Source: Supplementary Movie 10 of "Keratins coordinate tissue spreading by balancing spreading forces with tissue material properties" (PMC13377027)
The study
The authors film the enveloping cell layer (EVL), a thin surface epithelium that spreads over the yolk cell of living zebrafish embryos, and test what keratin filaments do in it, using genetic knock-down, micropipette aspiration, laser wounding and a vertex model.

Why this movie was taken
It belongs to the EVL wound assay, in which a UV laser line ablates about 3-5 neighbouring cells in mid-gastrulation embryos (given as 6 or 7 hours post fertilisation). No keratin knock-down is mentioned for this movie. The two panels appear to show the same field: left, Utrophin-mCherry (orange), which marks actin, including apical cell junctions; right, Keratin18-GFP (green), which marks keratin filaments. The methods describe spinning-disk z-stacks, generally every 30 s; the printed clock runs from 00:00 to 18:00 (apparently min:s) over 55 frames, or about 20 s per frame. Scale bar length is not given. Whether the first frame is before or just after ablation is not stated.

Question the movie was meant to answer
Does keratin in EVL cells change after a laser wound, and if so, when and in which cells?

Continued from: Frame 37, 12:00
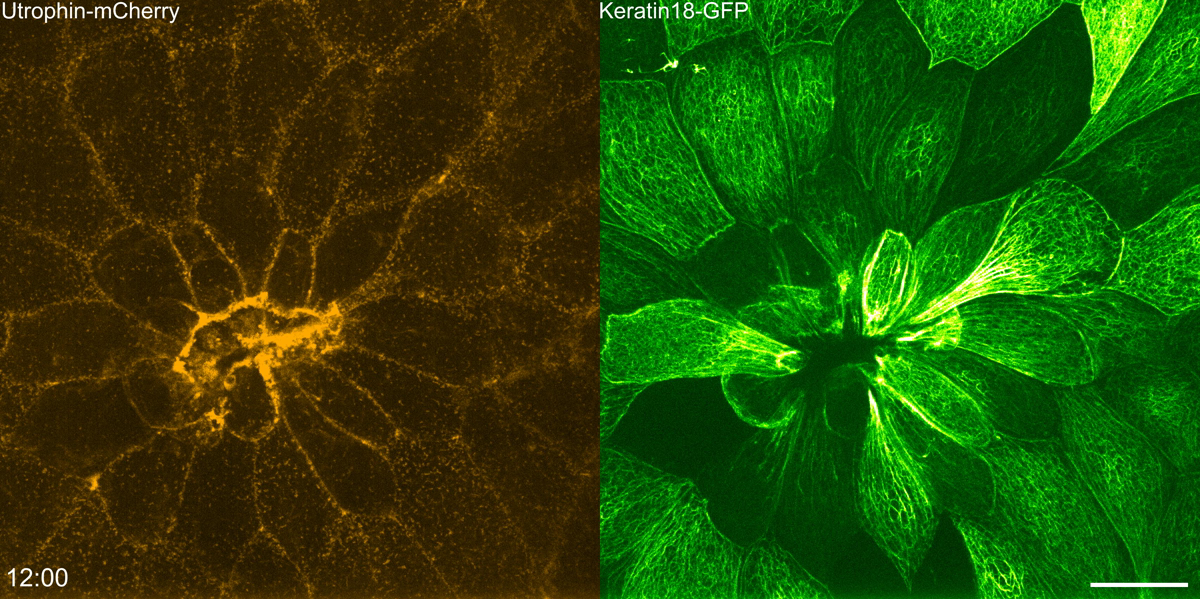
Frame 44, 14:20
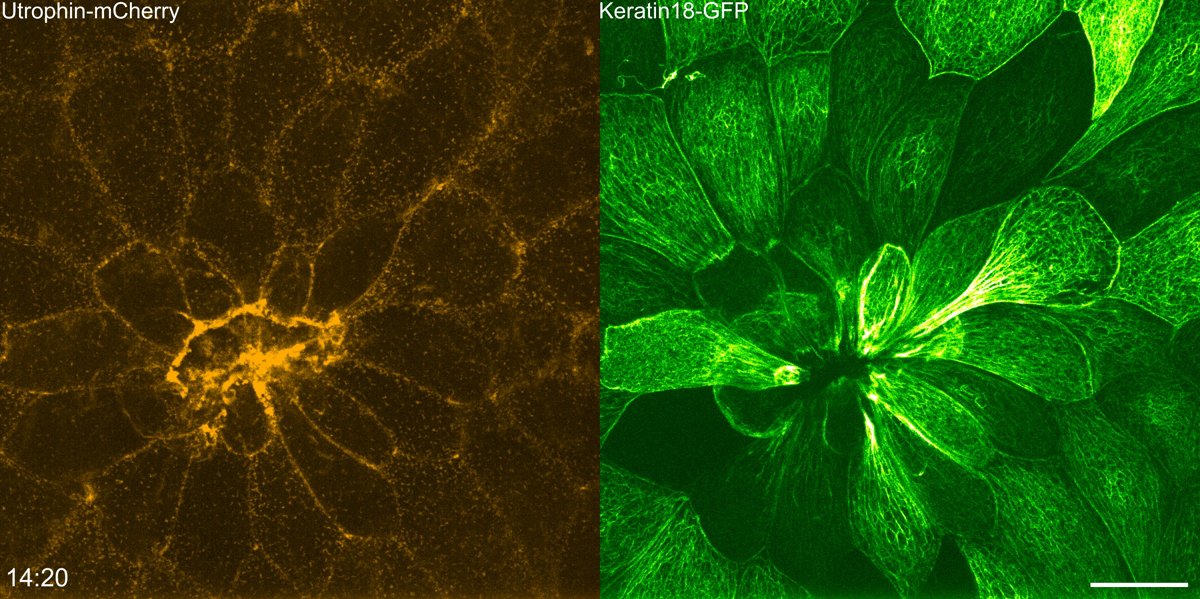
The EVL's upper fronts make one of their largest advances of this late phase, and the keratin-free slit now narrows clearly in its middle, by roughly a third. Their filaments reach well beyond the upper Utrophin strand, nearly half the scale bar, to the dense, ragged band below. The strand itself does not follow: the two Utrophin lines move apart and the rim lengthens a little. What closes is therefore the space ahead of the fronts, not the loop outlined by actin, and the strand probably lies at another depth or has lost its hold on these fronts.

Traction also seems to reach farther into the sheet. Second-row cells at the upper left shift toward the wound somewhat faster than the sheet drifts; their mesh looks more drawn out along that direction, with a brighter fringe on one wound-facing border, probably because tension passes through junctions from the first row.

In bordering cells, keratin bundles mostly persist rather than brighten. The left neighbour keeps a compact bright tip, and the fan-shaped cell keeps its cables. This looks like bundling approaching a plateau, and fits redistribution of filaments better than a general increase. The lower-left remnant's keratin keeps fading.

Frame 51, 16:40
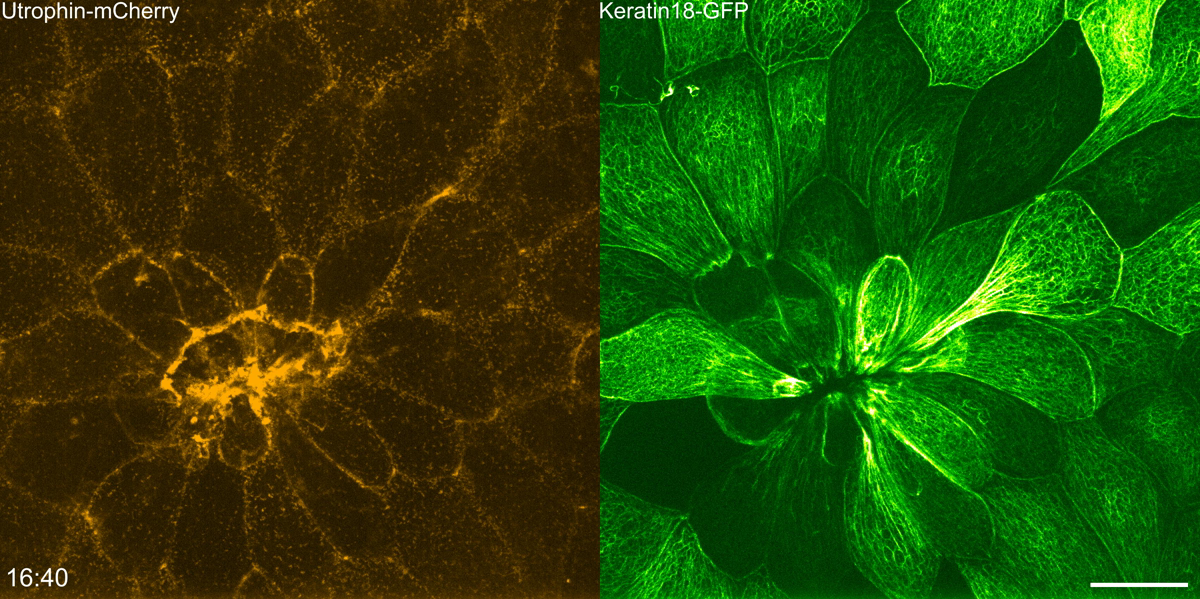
The EVL wound keeps closing by advance of the upper fronts, which shut the keratin-free space to the right of centre and reduce the rest to a thin, branched seam. Their filaments, including those of poorly labelled upper-left cells, now bridge much of the loop between the two Utrophin lines. The upper strand still stays behind and the rim lengthens a little more, so the actin loop no longer outlines the unclosed area.

Keratin bundling persists without a general increase, supporting the plateau. The bright spike in the petal-like cell below loosens into several parallel strands, while the small upper cell, now widening, gains inner filaments between its thick sides and the left neighbour's mesh draws into straighter lines toward its bright tip. Existing filaments are probably sharing load more evenly.

Utrophin also shifts among junctions: it thickens on a border radiating toward the upper right and weakens on radial borders below, perhaps because tension is redistributed. An actin patch appears over a keratin-poor upper-left cell, possibly a brief apical contraction, though its role is unclear. Keratin in a remnant beneath the upper fronts fades, as expected if it is deteriorating or sinking.

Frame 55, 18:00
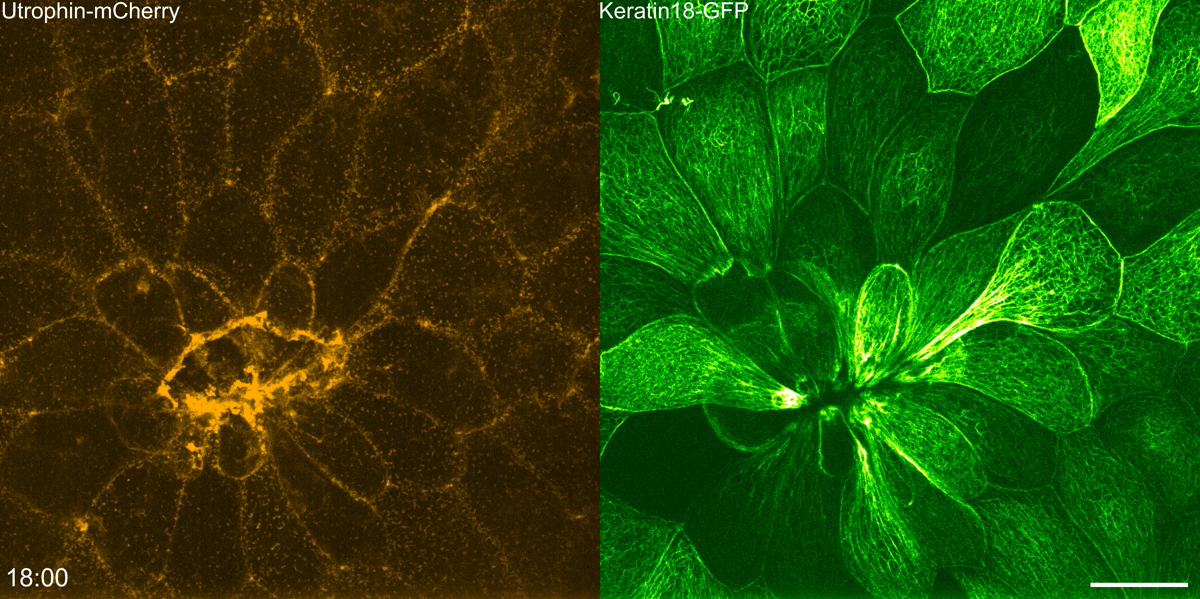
The EVL ends the movie nearly covered but not visibly sealed. Opposing keratin fronts are separated by only a thin, branched seam, and the upper fronts lie about two-thirds of the scale bar beyond the upper Utrophin strand. The loop still seen in actin at the left is largely bridged by keratin-containing cell fronts, so it should not be read as an equally large hole. The rim is about a fifth longer than at 07:20. The wound and surrounding rows shift together toward the yolk margin, probably through continuing epiboly.

Keratin bundling stays local: the left neighbour's bright tip packs a little tighter, and cables persist in the fan-shaped, small upper and petal-like cells. The actin patch in the keratin-poor cell is now a compact, dimmer spot.

Overall, keratin does change after wounding, mainly in intact cells bordering the gap. Early compaction gives way to alignment within about 2-3 minutes, then bundling from roughly 7 to 12 minutes and a plateau. Whole-cell signal does not rise after 05:00, so rearrangement of existing filaments could explain this. Saturated bright filaments and fading of the label mean added keratin cannot be excluded, and the movie does not show whether bundling aids closure.

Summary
The EVL is a tense epithelium whose actin-lined junctions and keratin meshes share load as it spreads over the yolk. At 00:00 it is intact; by 00:20 the laser has cut it, and it recoils slightly. Until about 01:40 surrounding cells shrink by roughly a third to nearly half, drawing the yolk margin toward the wound, while keratin compacts in remnants and thickens along neighbours' borders. The margin stops by 01:20 and then retreats, passing its starting position after about 07:20. From about 02:20 bordering cells stretch inward as their keratin aligns toward the gap. By 05:00 they form a petal-like rosette around a Utrophin-rich rim, which probably began forming earlier, out of focus. The rim never shortens in view: from 07:20 to 18:00 it lengthens by about a fifth. Instead, from about 07:00 the upper cells' fronts, with their own actin edge, leave the upper strand behind and advance across the slit, while keratin gathers into cables at wound-facing ends until about 12:00. The slit narrows most clearly after 12:00. At 18:00 only a thin keratin-free seam remains, and the actin loop is largely bridged by cell fronts; sealing is not shown.

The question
The movie partly answers the question. Keratin clearly reorganises: compare the meshes at 00:00 with border thickening at 01:40, filaments converging on the wound at 05:00, and cables at 12:00 that persist at 18:00. Early compaction involves remnants and several rows of neighbours; lasting bundling is strongest in intact cells bordering the gap, while most outer cells keep a mesh. Alignment starts by about 02:20-03:20. More keratin per cell is not shown: early brightening is no greater than cell shrinkage would give, and after 05:00 the average signal of bordering cells stays level or falls slightly, though usually less than in outer rows. Saturation, label fading, cell stretching and focus limit that comparison. The same embryo appears as the control-morpholino example in the companion wound movie. There, a keratin-depleted embryo has a complete actin ring by 01:40 that roughly halves in length by 05:00. Two embryos with differently shaped wounds cannot show that keratin causes the difference, and mosaic reporter expression leaves it open how general the response is.

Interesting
1. Contraction spreads several rows within about a minute, then reverses (00:40-02:20). A calcium-triggered myosin pulse could brace the sheet; in fly embryo epidermis, laser wounds send a calcium wave several cell rows outward within seconds (PMC3629559). I am confident of the shape change, not its cause. Image calcium and myosin together, then block each.

2. Individual bordering cells build cables at the wound-facing end while keeping mesh at the far end (12:00, 18:00). Keratin may be organised by local tension within one cell. The polarity is clear; the mechanism is uncertain. Cut the actin strand or the front and see whether cables relax; photoconvert keratin to separate rearrangement from new supply.

3. Keratin-filled fronts pass the upper actin strand from about 07:00 and end well beyond it (09:40-18:00), after already crossing rounded remnants. Protrusion, perhaps at another level, may close this wound more than a purse string does. I am confident of the crossing in projection, unsure of depth or whether the strand belongs to the fronts or to remnants. Full z-stacks with membrane, myosin and viability markers, followed until closure, would test this.

